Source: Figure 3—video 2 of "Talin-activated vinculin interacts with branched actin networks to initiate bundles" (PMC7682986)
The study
The authors mix purified proteins on glass, without cells, and use light microscopy and cryo-electron tomography to test how full-length human vinculin, switched on by a talin fragment (VBS1), affects the organization and dynamics of actin networks.

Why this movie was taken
It follows actin assembly at the single-filament level by two-colour TIRF microscopy, which shows only what lies close to the glass. The mix holds 0.9 µM actin (Alexa-647), 300 nM VBS1-activated vinculin (Alexa-488), 12 nM Arp2/3 complex, which nucleates branches, and 80 nM WAVE WA, which activates Arp2/3. A companion movie omits vinculin. Left panel: actin, cyan; right panel: full-length (FL) vinculin, green; same field in both. The panels are narrower, with black margins, in the first frame. The printed clock runs from 00:00 to 20:50, most likely min:s; imaging in these assays started about 2 min after the mix was injected. Scale bar 4 µm.

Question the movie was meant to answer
How are actin filaments arranged over time when they assemble with active Arp2/3 and activated vinculin, and where and when is the vinculin signal seen relative to actin?

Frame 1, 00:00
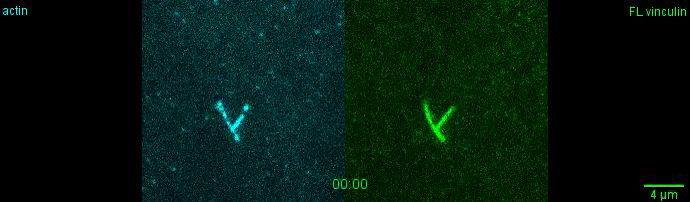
This is a reconstituted actin network built from purified parts. Actin monomers add mainly at filament barbed ends. Arp2/3 complex, switched on by WAVE WA, binds the side of an existing filament and starts a daughter at roughly 70°, so growth normally yields a branched tree. Vinculin is autoinhibited when its head holds its tail; the talin fragment VBS1 binds the head and frees the tail to bind F-actin. From other work, activated vinculin can dimerize through its tail and crosslink filaments into bundles. The experiment asks how these two activities combine: whether filaments stay splayed as branches or are gathered together, and whether vinculin arrives with the actin or later.

Assembly has already begun, as expected about 2 min after mixing. One Y-shaped actin structure, a roughly 4 µm stem with a 2–3 µm side arm, stands among a few faint specks. The arms meet at about 60°, which suggests an Arp2/3 branch, although two crossing or joined filaments could look similar. Vinculin already decorates the stem and arm along nearly their whole length, not just the junction, and more evenly than the patchy actin label, so it is binding filament sides. Whether each arm is a single filament or already a thin bundle cannot be told yet.

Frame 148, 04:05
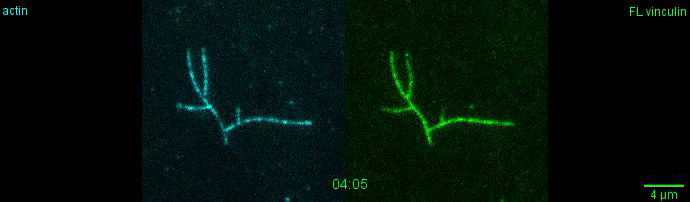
Arp2/3 is building a branched tree while activated vinculin coats its filaments without yet visibly gathering them. The original stem and side arm each gained about 6 µm, roughly 1.5 µm/min or 9 subunits per second, close to the rate expected for free barbed ends at 0.9 µM actin. The stub below the first junction barely changed, marking it as the pointed-end side. Vinculin therefore does not seem to block elongation here.

Three daughters emerged in turn: one near the stem's growing end from about 01:20, one on its opposite side by 02:45, and a short one on the side arm by about 03:25. This supports reading the original Y as an Arp2/3 branch.

Vinculin follows the new growth, though its signal is fainter on young branches and some tips, so binding may lag polymerization. The upper pair swung from widely splayed to nearly parallel, still separated by a gap, probably thermal bending that could bring filaments within crosslinking reach.

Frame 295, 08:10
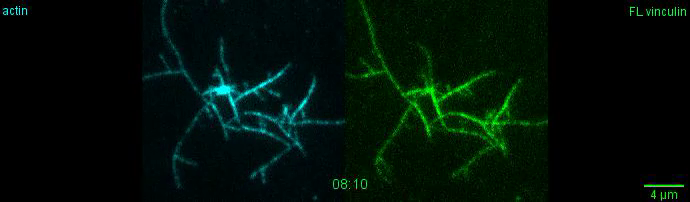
Activated vinculin now appears to hold together filaments that Arp2/3 branching brings into reach, and the first bundles form. The near-parallel upper pair splayed apart again at 04:20, so that approach was a transient swing. At 04:50 the swinging upper branch met the growing side-arm daughter, and this contact then held. A clearer case followed: a new branch at the upper branch's base, visible by 05:25, grew beside the old stem until 06:25, then swung onto it from 06:30. By 06:45 the two formed one thicker segment, brighter in both actin and vinculin. Crosslinking by vinculin probably locks such encounters, though further branching also adds signal.

Vinculin is strong along these thickened segments and weaker on peripheral arms, consistent with bundling. It is also high at the dense actin node formed by 07:30, probably a knot of short branches.

A second small tree, which appeared beside the side arm at 04:25 and probably landed from solution, grew and became entangled with it; one of its arms reaches the original stem's base by 08:10. Outer filaments keep elongating and branching. The original side arm looks thin in actin next to the thickened segment from about 07:10, but vinculin stays continuous there, so it has probably not come off.

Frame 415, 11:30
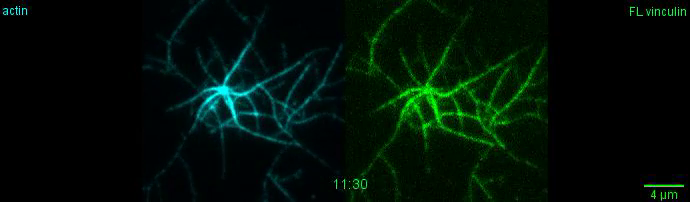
The dense Arp2/3-built node has become the hub of a star: filaments leaving it are being gathered into tapering bundles, while outer branches stay mostly thin and splayed. The long arm that met the side-arm daughter at a sharp angle just below the node was linked to the node by a second filament around 09:15. By 10:25 it left the node in one smooth curve. The side-arm daughter's own segment below the node also thickened: its actin signal rose by about two-thirds between 09:50 and 10:30 and crept up further to 11:30, and the old stem's bundle beside it brightened less. Activated vinculin probably zips neighbouring filaments together from their shared base, where branching keeps them close, although continued nucleation also adds actin there.

Vinculin rises along these thick arms together with actin and marks the node strongly throughout. Outer filaments carry it more faintly, consistent with fewer filaments per arm. They still elongate, so bundling has not stopped assembly. Their fading actin could partly be bleaching.

The original side arm's thin stretch had filled in by 08:50 and the arm stayed in place, so it was not broken.

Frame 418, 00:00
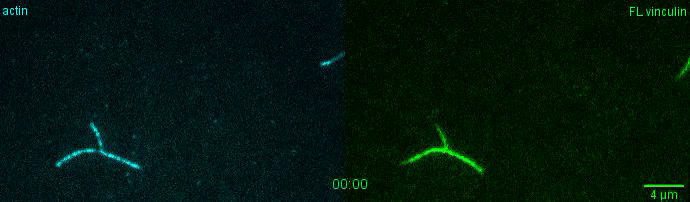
A second assembly is shown here from its start. The clock is back at 00:00 and the field is different, so the bundled star has not disassembled; it is simply no longer followed.

In this field, Arp2/3 has probably already started a single branch. A gently bent filament of about 8–9 µm carries a side arm of roughly 2.5 µm, and no dense node has formed. The arm makes an angle near 70° with one half of the mother, as Arp2/3 would produce. If so, that half leads to the mother's barbed end, but only growth can confirm this.

Activated vinculin again coats both filaments. It is clearly stronger on the mother than on the daughter, more so than the actin contrast. This fits the earlier idea that vinculin accumulates after polymerization, although a mother made of more than one filament is also possible. At this stage vinculin decorates branched filaments without visible bundling, as in the first field. Another vinculin-bound filament enters at the field's edge.

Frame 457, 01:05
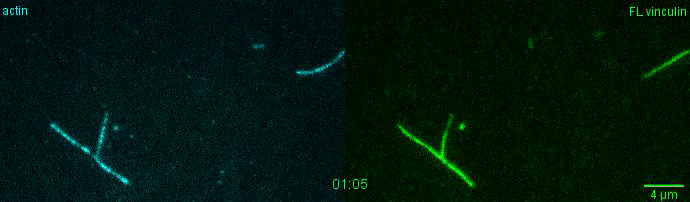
The tree is growing by adding actin at barbed ends, with no new branch and no bundling yet. The daughter lengthened from about 2.6 to 4.3 µm, roughly 1.5 µm/min, matching the first field and showing again that the vinculin coat does not prevent elongation. The mother's half at about 70° to the daughter gained perhaps 0.5 µm, while the other half stayed near 4.2 µm. This supports the predicted polarity and an Arp2/3 branch, though the mother's slower growth is unexplained; tilting away from the glass or a transient pause are possible.

Vinculin fades toward the daughter's growing tip but stays strong to the mother's presumed pointed end, consistent with vinculin accumulating on older actin.

The mother bends from arched to nearly straight and the daughter swings with it without detaching, so the junction survives what are probably thermal motions. Each marker catches slightly different shapes, probably because they are imaged in turn. The filament at the edge reaches further in, through growth, movement or both.

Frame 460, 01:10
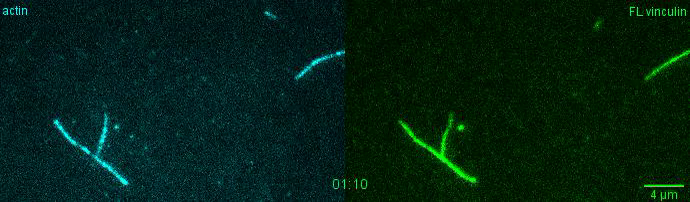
The tree is essentially unchanged over these 5 seconds, apart from filament bending. At the earlier rate of about 1.5 µm/min, the daughter should add only about 0.1 µm, too little to separate from bending, and no new branch appears. The daughter goes from nearly straight to curved and the mother's presumed barbed-end half bows, while the junction stays put and keeps its angle near 70°, as expected for an Arp2/3 branch.

The filament at the field's edge reverses its curvature. Such fast flexing, probably thermal, suggests single filaments or thin bundles still free over much of their length, since a thick, tightly crosslinked bundle would be stiffer. Activated vinculin therefore coats these filaments without visibly bundling them or pinning them firmly to the glass.

Vinculin still thins toward the daughter's tip. Both markers look brighter, but so does the background, so this is not evidence of new vinculin binding or added actin.

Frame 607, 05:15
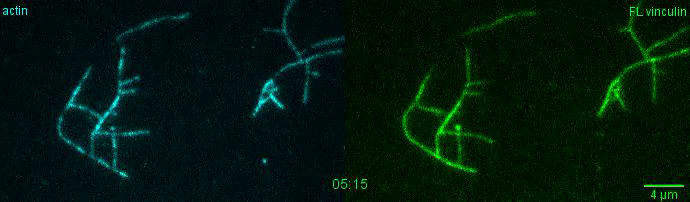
Arp2/3 turns the simple fork into a many-branched tree, and its arms begin to meet and close loops. The mother's presumed barbed-end half doubles from about 5.5 to 11 µm, while the opposite half stays at 4 µm. This confirms the predicted polarity and shows that its earlier slow growth was temporary or only apparent. The daughter reaches roughly 11 µm.

The daughter branches by 02:30 and the mother near its tip by about 03:10. The mother's new branch touches the daughter from about 04:50, still with brief gaps, and by 05:15 a sub-branch of the daughter's side arm reaches the mother's pointed-end half. Vinculin could crosslink these contacts, but persistence is not yet shown. The mother curved before they formed, so they did not cause its bend.

The daughter's segment above its first branch brightens in actin and vinculin from about 03:10, perhaps through early filament alignment. New arms and a mobile, elongating free filament carry less vinculin. The neighbouring tree shows a clearer pairing: in its actin-rich cluster two filaments, separate side by side at 04:50, meet at their tips by 05:00 and have largely closed into one arm by 05:15. The cluster is then the most vinculin-rich part of that tree, as expected if vinculin joins them.

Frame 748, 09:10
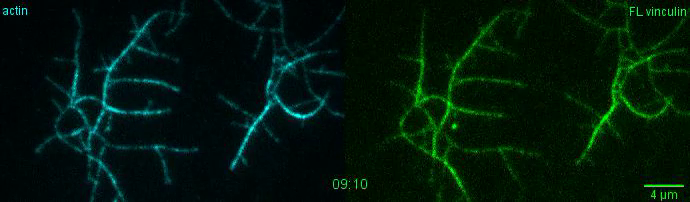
Growing Arp2/3 branches are now being captured by older filaments and guided along them, making bundles within the tree. Both contacts seen at 05:15 persist. Beyond its contact with the daughter's sub-branch, the mother's pointed-end half kinks and brightens by 05:55, then lengthens rapidly between 06:30 and 07:10. Pointed ends should hardly grow at this actin concentration, so the sub-branch has probably aligned with the mother and carried its barbed end past it. The mother's branch likewise seems to run down the daughter's base, which brightens before a tip emerges below by 07:50. Both pairings would be antiparallel, suggesting that activated vinculin can link filaments of either polarity.

The free filament joins the daughter's tip by 05:55, by overlap or annealing. A comb of side branches elongates from the daughter, mostly thin and vinculin-poor, while vinculin stays strong on the trunk and thickened mother. Next door, the compact cluster extends into a thick, vinculin-rich arm bearing short branches.

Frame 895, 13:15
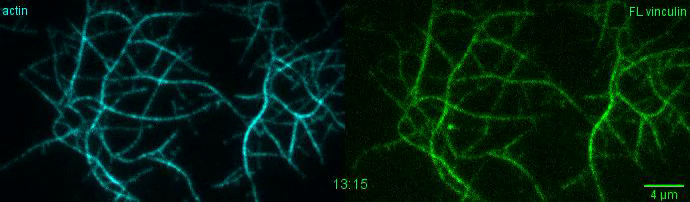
Separate Arp2/3 trees are now joining into one network of bundled trunks and thinner struts. One comb branch keeps elongating until, at 11:15, its tip meets a branch growing out from the neighbour's thick arm. They first meet at a sharp corner, which rounds off by 11:40–11:50 into a smooth bridge that persists to 13:15, with vinculin along it. Because both tips advanced toward each other, their overlap would probably be antiparallel, supporting the earlier suggestion that vinculin links either polarity. The rounding suggests that the two filaments aligned along a growing overlap.

The thick arm flexes between straight and bent as one continuous unit until 11:15. After the bridge forms it bends beside that branch's base from 11:25, most sharply by 11:50, and stays bent. Forces from attached filaments may hold it, though growth against an obstacle is possible.

Under the neighbour's curved bundle, faint sprouts become a bright spike by 11:10, probably several filaments gathered together. Its contact with another branch seems to open by 12:35 and re-form, so not every encounter locks. Branches also link the daughter trunk to the mother's extended half. Vinculin remains strongest on thick arms, and new side branches show that bundling still permits nucleation.

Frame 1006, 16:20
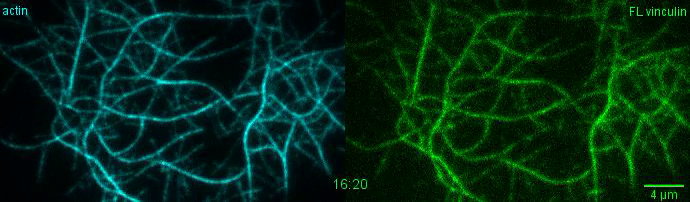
The two Arp2/3-built trees are being tied together at more points, but not every link holds. The original tree's lower arm and a short arm of the neighbour touched at their tips at 13:25, parted by 13:40 and met again at 13:45. They then crossed, and a short free tip stuck out past the crossing until 14:05. By 14:10 that tip had gone and the pair made one smooth U-shaped bridge that lasts to 16:20, as if the overlapping ends zipped together rather than annealed end to end. By 14:50 a second comb branch lines up with the stub on the neighbour's thick arm, making a nearly straight strut that also persists. Vinculin lines both, so it probably locks overlapping tips, presumably antiparallel, although in the strut annealing could look similar.

The bridge seen at 13:15 qualifies the earlier note: its thin last segment fades, and by 15:50 it ends just beyond its crossing with the new strut. The overlap may have slipped, broken or lifted from the glass.

A top branch also elongates about 6 µm towards the neighbour, and many faint filaments appear between the trunks with little distinct vinculin. Polymerization and probably branching therefore continue, while the vinculin-rich trunks largely keep their layout, a scaffold stabilized perhaps by crosslinking.

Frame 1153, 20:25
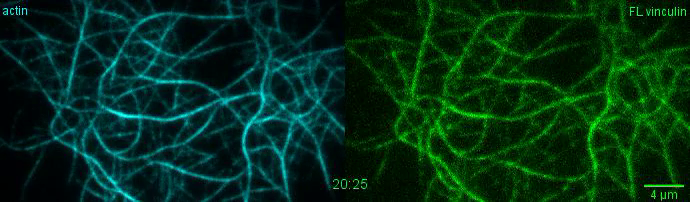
The network is now reinforcing links it already has more than making new ones, turning the connection between the two trees into a thicker bundle. The nearly straight strut becomes continuous by 17:40, then brightens in both actin and vinculin, until by 20:25 it rivals the old trunks. Activated vinculin probably recruits further filaments along it. One candidate is a lower branch that grows 2–3 µm by about 18:20, curves upward and converges on the strut beside its crossing with the older bridge. It stays there, and the strut brightens beyond that point.

The older bridge's faint end again extends past the crossing and by 19:45 reaches the bend in the neighbour's thick arm. Its earlier loss was therefore not final: regrowth or return from above the glass fits better than lasting detachment. The U-shaped bridge stays connected but dims in both markers, perhaps by partly lifting.

Faint filaments keep filling the gaps, and vinculin now marks more of the neighbour's looped meshwork, consistent with vinculin accumulating as filaments age and overlap.

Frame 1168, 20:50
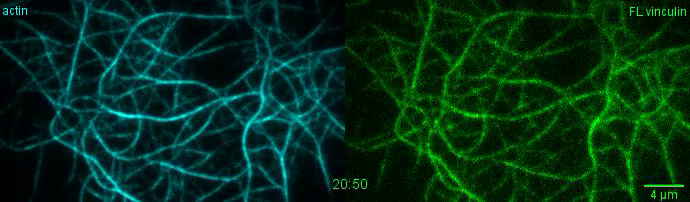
The joined network holds its architecture over these last 25 seconds, with no clear new link, break or bundle. The trunks, the thickened strut, the older bridge's contact with the neighbour's bent arm and the U-shaped bridge all keep their place and shape. Early in this field, by contrast, the young tree flexed visibly within 5 seconds. That loss of motion fits bundles stiffened and tethered at many points, probably by activated vinculin crosslinks, although crowding and branch junctions also restrain them. A thin filament at the original tree's outer edge still swings, so loosely attached filaments remain mobile.

Vinculin stays strongest on the thick bundles and fainter on the thin filaments between them. Its brightness fluctuates without a trend, so no net binding or release can be read. Free barbed ends at the early rate would add about 0.6 µm, hard to follow in this dense mesh, so the stillness does not show that polymerization has stopped.

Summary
Arp2/3, activated by WAVE WA, starts daughter filaments on the sides of mothers. These daughters elongate at their barbed ends, while VBS1-activated vinculin binds filament sides and probably crosslinks filaments that meet. In the first field (00:00–11:30), a vinculin-coated Y grew into a splayed tree by 04:05. A filament contact held from 04:50, a new branch swung onto the old stem at 06:30–06:45 and stayed, and by 11:30 a dense, actin-rich node radiated tapering bundles.

The second field begins again at 00:00 with a single fork. Its daughter grew about 1.5 µm/min despite its vinculin coat, and the fork still flexed freely at 01:10. By 05:15 the fork had become a many-branched tree with closing loops. By 09:10 new branches appeared to run along older filaments, thickening them. Bridges joined two neighbouring trees from 11:15 to 14:50, and one strut became a thick bundle by 20:25. At 20:50 thick trunks formed a stable scaffold, with thin filaments between them.

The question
The movie answers this largely. The arrangement over time is clear: forks (00:00, 01:10), then splayed trees (04:05), then bundled stars (11:30) and interconnected bundles with thinner branches (13:15, 20:50). Vinculin is already on the filaments in the first frames, along their sides rather than only at junctions. It is weaker on young branches and growing tips, and strongest on older, thicker arms. Bundling becomes visible only later, once filaments meet.

The companion movie without vinculin supports a role for vinculin. Up to its end at 07:25, its trees also form dense bright nodes, so nodes do not need vinculin, but neighbouring filaments mostly stay splayed and entangle rather than closing into smooth bundles. It is one shorter and denser field, so it cannot be compared with the late bundles here. TIRF cannot count filaments in a bundle, and thicker arms carry more vinculin partly because they contain more actin.

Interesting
1. The mother's pointed-end half stayed near 3.9 µm until 06:30, then gained over 1 µm by 07:10 after a branch had joined it. That branch met it roughly 2 µm from its end, so growth along it at 1.5 µm/min would pass the end at about that time. Vinculin may hold growing filaments along others in antiparallel orientation. Another companion movie, without Arp2/3, shows one filament folding back and closing into a vinculin-lined hairpin, which is antiparallel. Moderately sure; annealing is an alternative. Polarity-marked filaments or tomography would test it.

2. Vinculin lags on new growth. At 04:05 it is about twice as strong on the original stem as on the newest tips, although actin there is no brighter, so extra filaments are an unlikely cause at this stage. Slow binding or a preference for aged (ADP) actin could explain it. The lag is fairly certain, its cause is not. Measure vinculin against segment age, varying vinculin concentration and comparing ADP-actin with actin held in an ADP-Pi-like state.

3. Links differ in stability: one pair of tips touched at 13:25, parted by 13:40, then crossed and zipped into a lasting bridge by 14:10, while another bridge's end faded by 15:50 and later returned. Attachments may need enough overlap to lock. Tentative, because filaments can leave the TIRF field. Three-dimensional imaging, or pulling overlaps of known length with optical tweezers, would test it.

